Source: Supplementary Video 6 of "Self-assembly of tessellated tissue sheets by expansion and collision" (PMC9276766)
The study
The authors grow MDCK-2 dog kidney epithelial cells as separate monolayers in silicone stencils on collagen IV-coated plastic, remove the stencils so the tissues can spread towards each other, and film them. They vary tissue shape, size, cell density and cell type.

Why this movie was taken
It belongs to the experiments on pairs of rectangular tissues of the same cell type and size but different starting cell density. Three panels show initial density ratios of 1.5 (top), 2.0 (middle) and 2.5 (bottom); the denser tissue is always on the left. Phase-contrast images (4x objective) show the cells. Green (left) and magenta (right) are overlays marking which tissue is which, segmented from membrane dyes; their brightness is not a measure of any protein or of cell density. Areas outside the tissues are masked black. Frames are 20 min apart; the printed clock runs from 0 to 2880 min (48 h), with imaging starting about 30 min after stencil removal. Scale bar 250 µm.

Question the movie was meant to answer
How does the border between two tissues of the same cell type behave over time, and does this depend on the initial difference in cell density?

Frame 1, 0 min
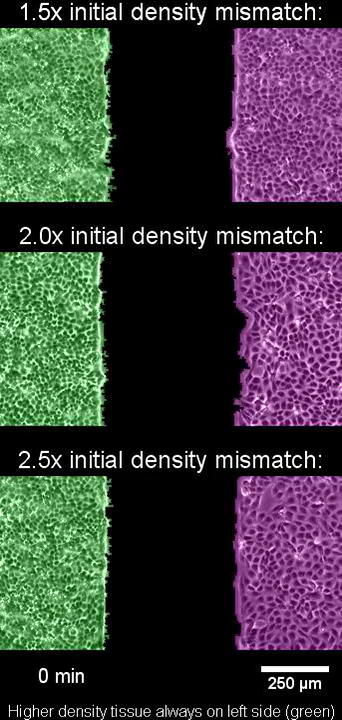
Each panel pairs two MDCK monolayers, sheets of kidney epithelial cells joined by E-cadherin junctions and gripping collagen IV through integrins. Inside such a sheet, neighbours confine one another. In other MDCK work, a newly freed edge lets cells polarise toward open space, extend Rac-driven lamellipodia and pull followers through their junctions, so the sheet spreads and its cells flatten. Crowded cells may also carry more compressive stress, or simply have more cells to feed outward, than sparse ones.

Because both tissues here are the same cell type, density is the intended difference between them. The experiment asks what happens once they collide: whether the border stalls, as contact inhibition of locomotion would favour, or the denser tissue displaces the sparser one, and whether that scales with the mismatch.

For now the tissues are still separate, about 450–500 µm apart and roughly half an hour after release. Their fronts remain nearly straight, keeping the stencil's outline, with only shallow bulges and no long leader-cell fingers. The dense tissues are packed with small, phase-bright-bordered cells, while their partners' cells become visibly larger and more spread from the 1.5 to the 2.5 pairing. Migration has therefore barely begun, and the density difference is already built into cell size.

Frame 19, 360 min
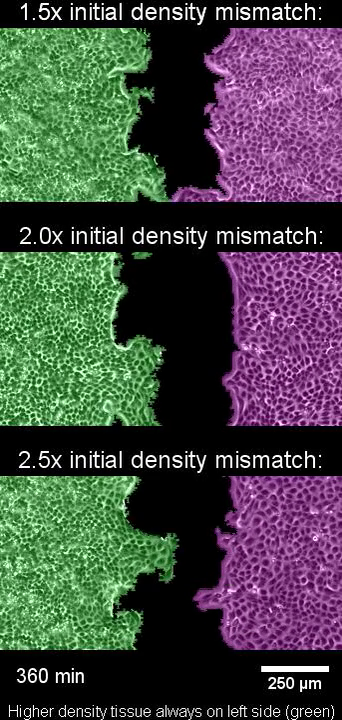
The released edges have broken symmetry, and collective migration now runs through multicellular fingers. In all three dense tissues a bud appears within the first hour. The 2.5 finger reaches about 130 µm by 2 h, then slows, gaining roughly another 120 µm by 6 h as its base and neck broaden. Its cells are larger than those in the packed interior, and followers stretch toward it, so crowded cells are probably decompressing as leaders pull through cadherin junctions and cells behind feed in. Between fingers the edges stay concave and bright-rimmed; in other MDCK work such margins carry contractile actomyosin cables that suppress new leaders.

The sparser partners advance less. The 2.0 tissue mostly fills its notches and stays nearly straight, while the 1.5 and 2.5 tissues send out later fingers. Opposing fingers nearly meet at the lower edge of the 1.5 pair. Elsewhere the fronts remain apart, so displacement is still untested.

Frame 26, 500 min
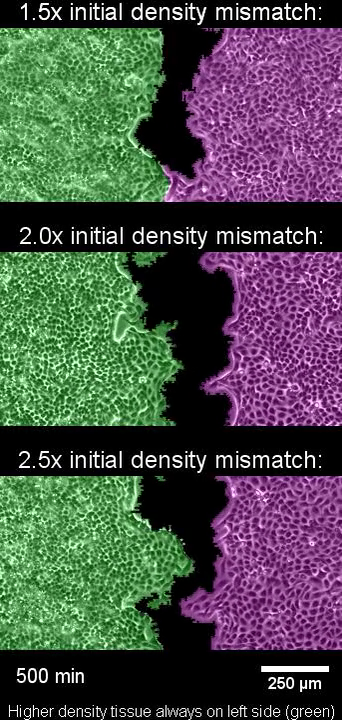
The first collision has happened, and contact converts two free fronts into a stalled one. In the 1.5 pair the opposing fingers meet at about 380–400 min, and their shared border then shows no clear net shift through 500 min. Contact probably suppresses lamellipodia facing the neighbour and lets E-cadherin junctions start forming, though neither is visible here. One small border over two hours, at the lowest mismatch, cannot yet show whether the denser tissue will displace its partner.

Elsewhere the free edges keep migrating. The dense 2.5 finger widens into a lobe of enlarged cells while its tip gains about 60 µm, so followers are filling in behind the leaders. Dense protrusions also bridge their notches, enclosing a bright-rimmed pocket in the 2.0 tissue. Its sparse partner now breaks its straight edge with two fingers, flanking a concave margin that lags. The 2.0 and 2.5 pairs have not touched.

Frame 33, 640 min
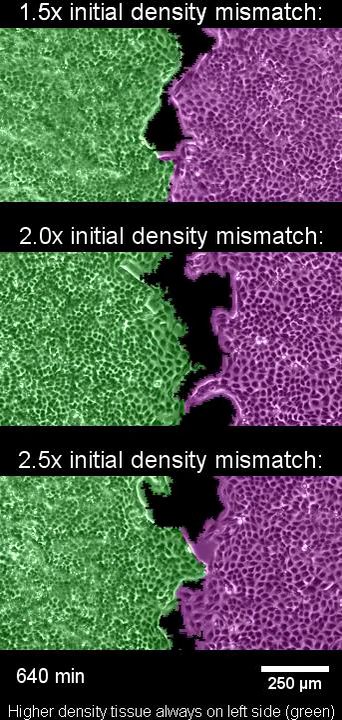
Collision has now begun in all three pairs, and it happens finger by finger, so the first borders are interlocking rather than straight. In the 2.5 pair, the dense lobe meets its partner at about 600 min, its tip entering a recess beside the sparse finger. That finger has stopped advancing, while sparse material appears along the lobe's upper flank, perhaps a thin lamella, though segmentation could misassign so narrow a strip. In the 2.0 pair, the sparse finger elongates, curves and touches the dense front only around 640 min, its concave, bright-rimmed margins suggesting that cells under tension hold its base.

Free edges keep moving until contact: the lower dense 2.0 front gains roughly 60 µm, its cells enlarged, and its bright-rimmed pocket closes, probably by crawling plus purse-string contraction. In the 1.5 pair, a second contact is forming and enclosing a pocket, while the older border has shifted little. The newer borders are too young to reveal density-driven displacement.

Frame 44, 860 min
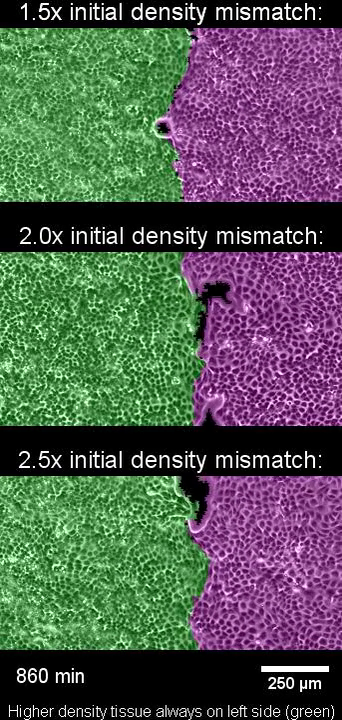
The tissues are zipping into continuous borders, and the dense side now shows its first signs of displacing its partner. In the 1.5 pair, the older border creeps roughly 30–45 µm into the sparse tissue, while its pocket shrinks to a small bright-rimmed hole, consistent with crawling plus purse-string closure. In the 2.0 pair, the sparse finger holds its ground and broadens until about 780 min, then its border is carried back about 20–30 µm. Meanwhile the sparse tissue makes an upper contact around 740 min, leaving a narrow gap between junctions.

In the 2.5 pair, the lower gap seals by about 760 min. The lobe tip barely advances, but the recessed border below it moves toward the sparse side, straightening the boundary. Interfacial tension could smooth it, yet the lobe does not retreat to compensate, suggesting net gain by the dense tissue.

Behind every border, however, both sheets still flow into it: dense cells at about 15–23 µm/h, sparse cells against them at about 7–11 µm/h. Cells at the border yield, but no sparse sheet is yet carried back. This convergence probably explains why dense 2.0 front cells have become smaller again, and such crowding could push the border. Shifts are similar across pairs, so dependence on mismatch is unresolved.

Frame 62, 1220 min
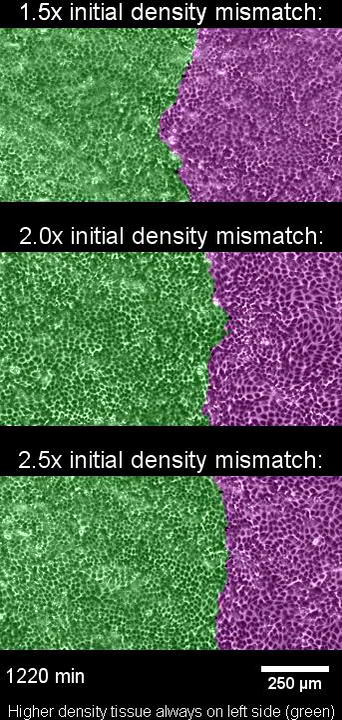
The 2.0 and 2.5 dense tissues now displace whole partner sheets, while the 1.5 pair reaches a standoff. Sparse cells far behind the border were still moving toward it at 860 min. That flow reverses by about 1000 min in the 2.5 partner and by about 1100–1200 min in the 2.0 partner, which then move away with their borders. Those borders advance on average about 90 and 65 µm in 6 h, far beyond anything gap closure requires. The 1.5 border gains only about 10 µm by 1040 min, then slips back nearly as far. Its upper and lower ends advance, but the sparse wedge where the pocket closed and the border below it retreat 10–20 µm. Cells already look similarly packed on both sides there, which fits a weak drive. By 1100–1220 min, however, its deeper sparse cells drift away from the border.

In the 2.0 pair, a rounded bright cell (or debris carried on the sheet) behind the dense front drifts about 90 µm toward the border, outpacing the adjacent border. The dense sheet therefore moves as a body and crowds its front, consistent with a pressure gradient or traction acting across connected tissues. Cells shrink on both sides of this border, probably compressed.

The last gaps heal: the upper 2.5 gap by about 1000 min, and the 2.0 hole by about 1140–1160 min. The two sides interlock without obvious mixing.

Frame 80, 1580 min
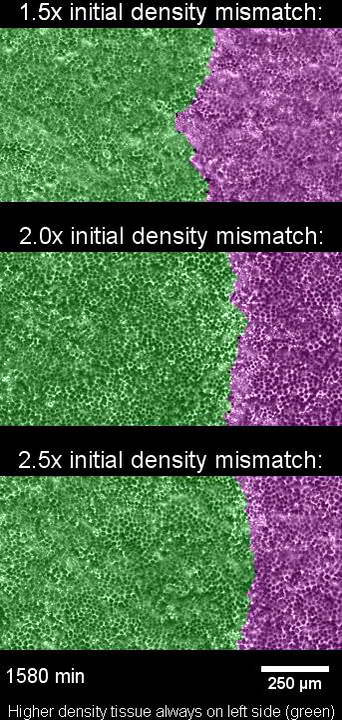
The 1.5 standoff breaks: from about 1240 min its border starts to move, so all three dense tissues now displace their partners. The 1.5 border shifts about 70 µm in 6 h, including the sparse wedge that had held still, against about 78 µm for 2.0 and 93 µm for 2.5. Once moving, the borders travel at similar speeds, roughly 12–16 µm/h, so in this interval displacement is only weakly graded with mismatch. The larger difference so far is how early each sparse sheet gave way. The wedge and the dense 2.0 bulge keep most of their shape, and sparse cells near the border and 200 µm beyond it move at similar speeds. The sheets therefore translate together rather than border cells invading singly.

Meanwhile the sparse 2.0 and 2.5 cells compact until their packing is hard to tell from that of their dense neighbours. In the 2.0 partner, large elongated cells become small and rounded. Compression explains little of this now, because the sparse sheets slide almost uniformly, and cells flow out of view rather than in. Division is the likelier cause; in other MDCK work the margins of expanding sheets fill with rapidly cycling cells (PMC7498264). Yet the borders have not clearly slowed, so a visible local packing difference is not needed to keep them moving. Pressure from farther back, or a partner drawn toward its own outer edge, could do so.

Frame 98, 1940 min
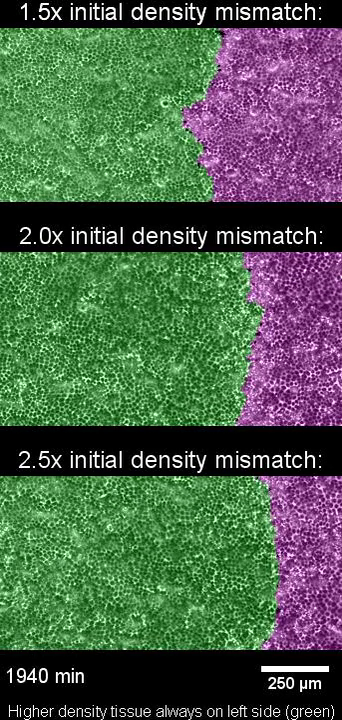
The border response now separates clearly by density mismatch: the 1.5 pair is approaching a standstill while the 2.5 dense tissue keeps displacing its partner. Over 6 h the 1.5 border gains only about 25 µm, nearly all before 1740 min. The 2.0 border advances about 55 µm, slower than before, and the 2.5 border about 93 µm at a nearly constant 15 µm/h. The grading that was tentative is therefore stronger, though still one pair per condition.

In the 1.5 pair, cells on both sides of the border slow together to about 1–3 µm/h, so the sheets stop as bodies. Their packing already matched before they began to move, so equal cell size does not by itself explain the stop. Cells in every tissue keep getting smaller, most likely by division, which could slow movement by crowding.

In the 2.5 pair, packing is also now similar across the border, yet this border has not slowed, so local cell size alone cannot set its speed. Late in the interval the dense sheet flows at about 14 µm/h near the border but only about 9 µm/h some 400 µm behind it, and slower still farther back. The front is thus spreading away from a lagging interior, and growth near the front probably supplies part of the advance. The partner moves off at nearly the border's speed, perhaps toward its own outer edge, outside view. Border shapes are largely preserved, again favouring collective translation.

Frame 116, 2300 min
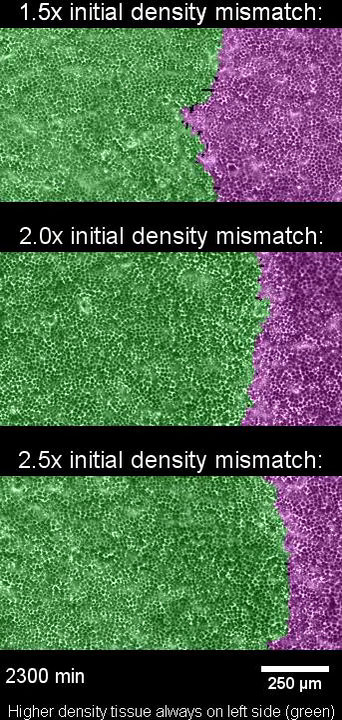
All three borders are now running down, and the sheets on both sides slow with them. The 1.5 pair has essentially stopped: its wedge tip holds still and its flanks shift at most 10–15 µm. A rounded bright cell in the dense sheet behind the wedge also stays put through 2240 min, so tissue flow there has stopped, not just the border. Black slits along this border are probably segmentation gaps, not reopened junctions.

The 2.0 border gains mostly 20–30 µm, with more at its upper end. The 2.5 centre advances about 40 µm, over half of it before 2060 min, then barely moves after about 2180 min. Dense 2.5 cells 400 µm behind the border are nearly still, and its partner slows too. The 2.5 border's steady speed at 1940 min therefore looks like a delayed slowdown.

Equalising density is one candidate brake, but local packing already matched across these borders before they slowed. What changes alongside the slowdown is packing on both sides, which keeps getting finer in every pair, probably through division. Crowding toward a jammed state, with growing friction and maturing adhesions, therefore explains the timing at least as well. In other MDCK sheets, cell speed falls with rising density in a glass-like manner (PMC7498264). Density differences outside view could still have contributed.

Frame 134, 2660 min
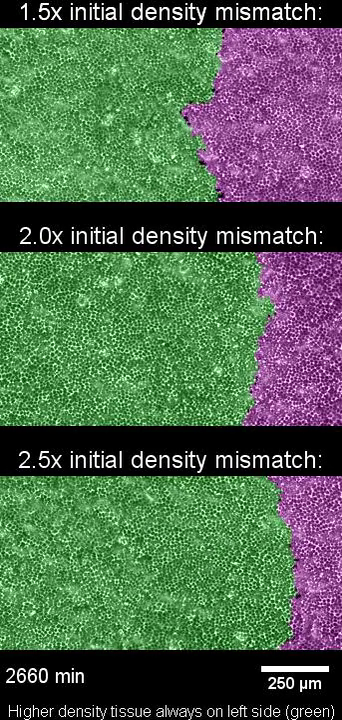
The tissues have reached near-equilibrium: the residual drive now barely exceeds the resistance to movement. The 1.5 border stays put, its wedge still intact, so interfacial tension is too weak to straighten it against the junctions, adhesion and crowding that hold these cells.

The 2.0 border creeps at most 10–20 µm, mainly at its bulge, while a bright rounded cell deep in the dense sheet stays put or slips slightly back. Tissue on either side of the border moves at only 1–2 µm/h, so what remains is a slow local creep, not a clear flow of the whole sheet.

The 2.5 centre gains about 20 µm in 6 h (3–4 µm/h, against 15 µm/h earlier), so it had slowed rather than stopped. Its lower recess advances about 40 µm, mostly after 2480 min, straightening that corner; local tension or leftover pressure could do this.

Cells keep getting finer on both sides of every border, probably through continued division, although the borders hardly move. New cells are therefore being packed in rather than spent on displacement. Similar packing fits an equalised pressure; jamming in this increasingly crowded tissue fits as well.

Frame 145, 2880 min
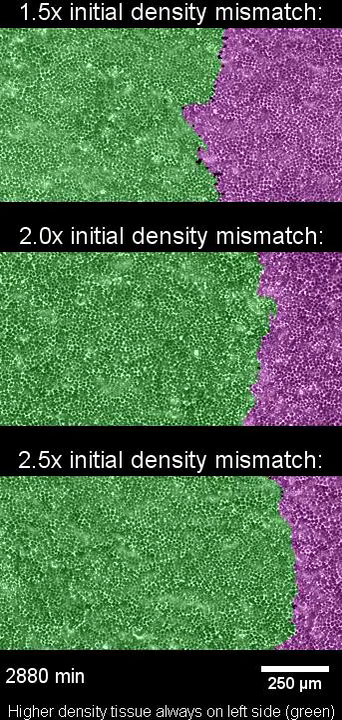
All three borders have now come to rest, and in the 2.5 pair the tissue on both sides has too. Its border shifts no more than about 10 µm in 220 min, and bright patches deep in the dense sheet and in its partner keep their places. Little net flow therefore remains to drive the border. Its lower corner also stops advancing, so the late straightening was probably a brief local relaxation. The 1.5 wedge and 2.0 bulge persist, with no obvious mixing.

The movie's answer is that the denser tissue displaces its like-typed partner, then stalls. Greater mismatch gives longer displacement: since 860 min the borders have moved on average about 115 µm (1.5), 240 µm (2.0) and 340 µm (2.5), from one pair each. Direction and grading favour a drive set by the initial density difference. How that drive ends is less clear. Packing within view matched across each border hours before it stopped, while cells everywhere went on getting smaller. Pressure may have evened out across the whole tissues, outer parts included, or crowding may have jammed both sheets. Stress was not measured.

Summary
Each pair of MDCK sheets behaves as two mechanically linked, crowded populations. After release, cells at the free edges migrate collectively. Fingers form and front cells enlarge, probably relieving crowding as followers feed in. Opposing fingers collide at about 380–400 min (1.5), 600 min (2.5) and 640 min (2.0), and the remaining gaps close by about 1160 min. At first both sheets keep flowing into the border. Then the sparse sheet's flow reverses and it is carried away with the border: by about 1000 min in 2.5, 1100–1200 min in 2.0, and only after a standoff, at about 1240 min, in 1.5. Tissue flow on both sides shows that whole sheets move. Once moving, all three borders travel at similar speeds (about 12–16 µm/h), so mismatch appears mainly in how early displacement starts and how long it lasts. Sparse cells shrink, first where flows converge, later probably by division, until packing looks similar on both sides. The borders stop later: 1.5 by about 1740 min, 2.0 and 2.5 slowing to a creep by about 2200 min. Cells keep getting smaller everywhere. A density-driven push fits the direction and grading; equalised pressure, jamming or stronger adhesion could each end it, and stress was not measured.

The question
The border between like tissues does not simply stall on contact. It moves toward the sparser tissue, slows and stops, with no obvious mixing. Displacement depends on initial mismatch: from 860 to 2880 min the borders advance on average about 115 µm (1.5), 240 µm (2.0) and 340 µm (2.5). Compare 860 with 1220 min for the 1.5 standoff, 1220 with 2300 min for displacement, and 2300 with 2880 min for the stall. In another movie of this study, an equal-density pair wanders only about 10 µm either way after 720 min, supporting density as the cause. The answer is clear for direction and eventual arrest, but partial for density dependence. There is one pair per ratio, fronts met at different times and places, and the sparse tissues' outer edges are out of view.

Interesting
1. The 1.5 wedge, formed where a pocket closed, is carried about 90 µm yet survives to 2880 min. The border may keep a record of its collision, with interfacial tension too weak to smooth crowded, solid-like tissue. Persistence is certain, the cause a guess. Test: ablate border junctions, inhibit myosin and image E-cadherin.

2. Dense 2.0 front cells enlarge while the edge is free (640 min), then become small again after contact (1220 min). Spreading may be reversible, or division may refill the front. Confidence is high for the size change, low for the mechanism. Test: track labelled nuclei with a FUCCI cell-cycle reporter.

3. Packing matches across each border hours before it stops, and in 1.5 before it starts to move in earnest. Local cell size therefore does not set border speed. Traction may matter as well as pressure: in another movie of this study, a blebbistatin-treated mismatched pair moves about 35 µm where its untreated partner moves about 130 µm. Yielding at the partner's outer edge may also contribute. Moderately sure. Test: block division, confine the outer edge, and map traction and flow across whole tissues.

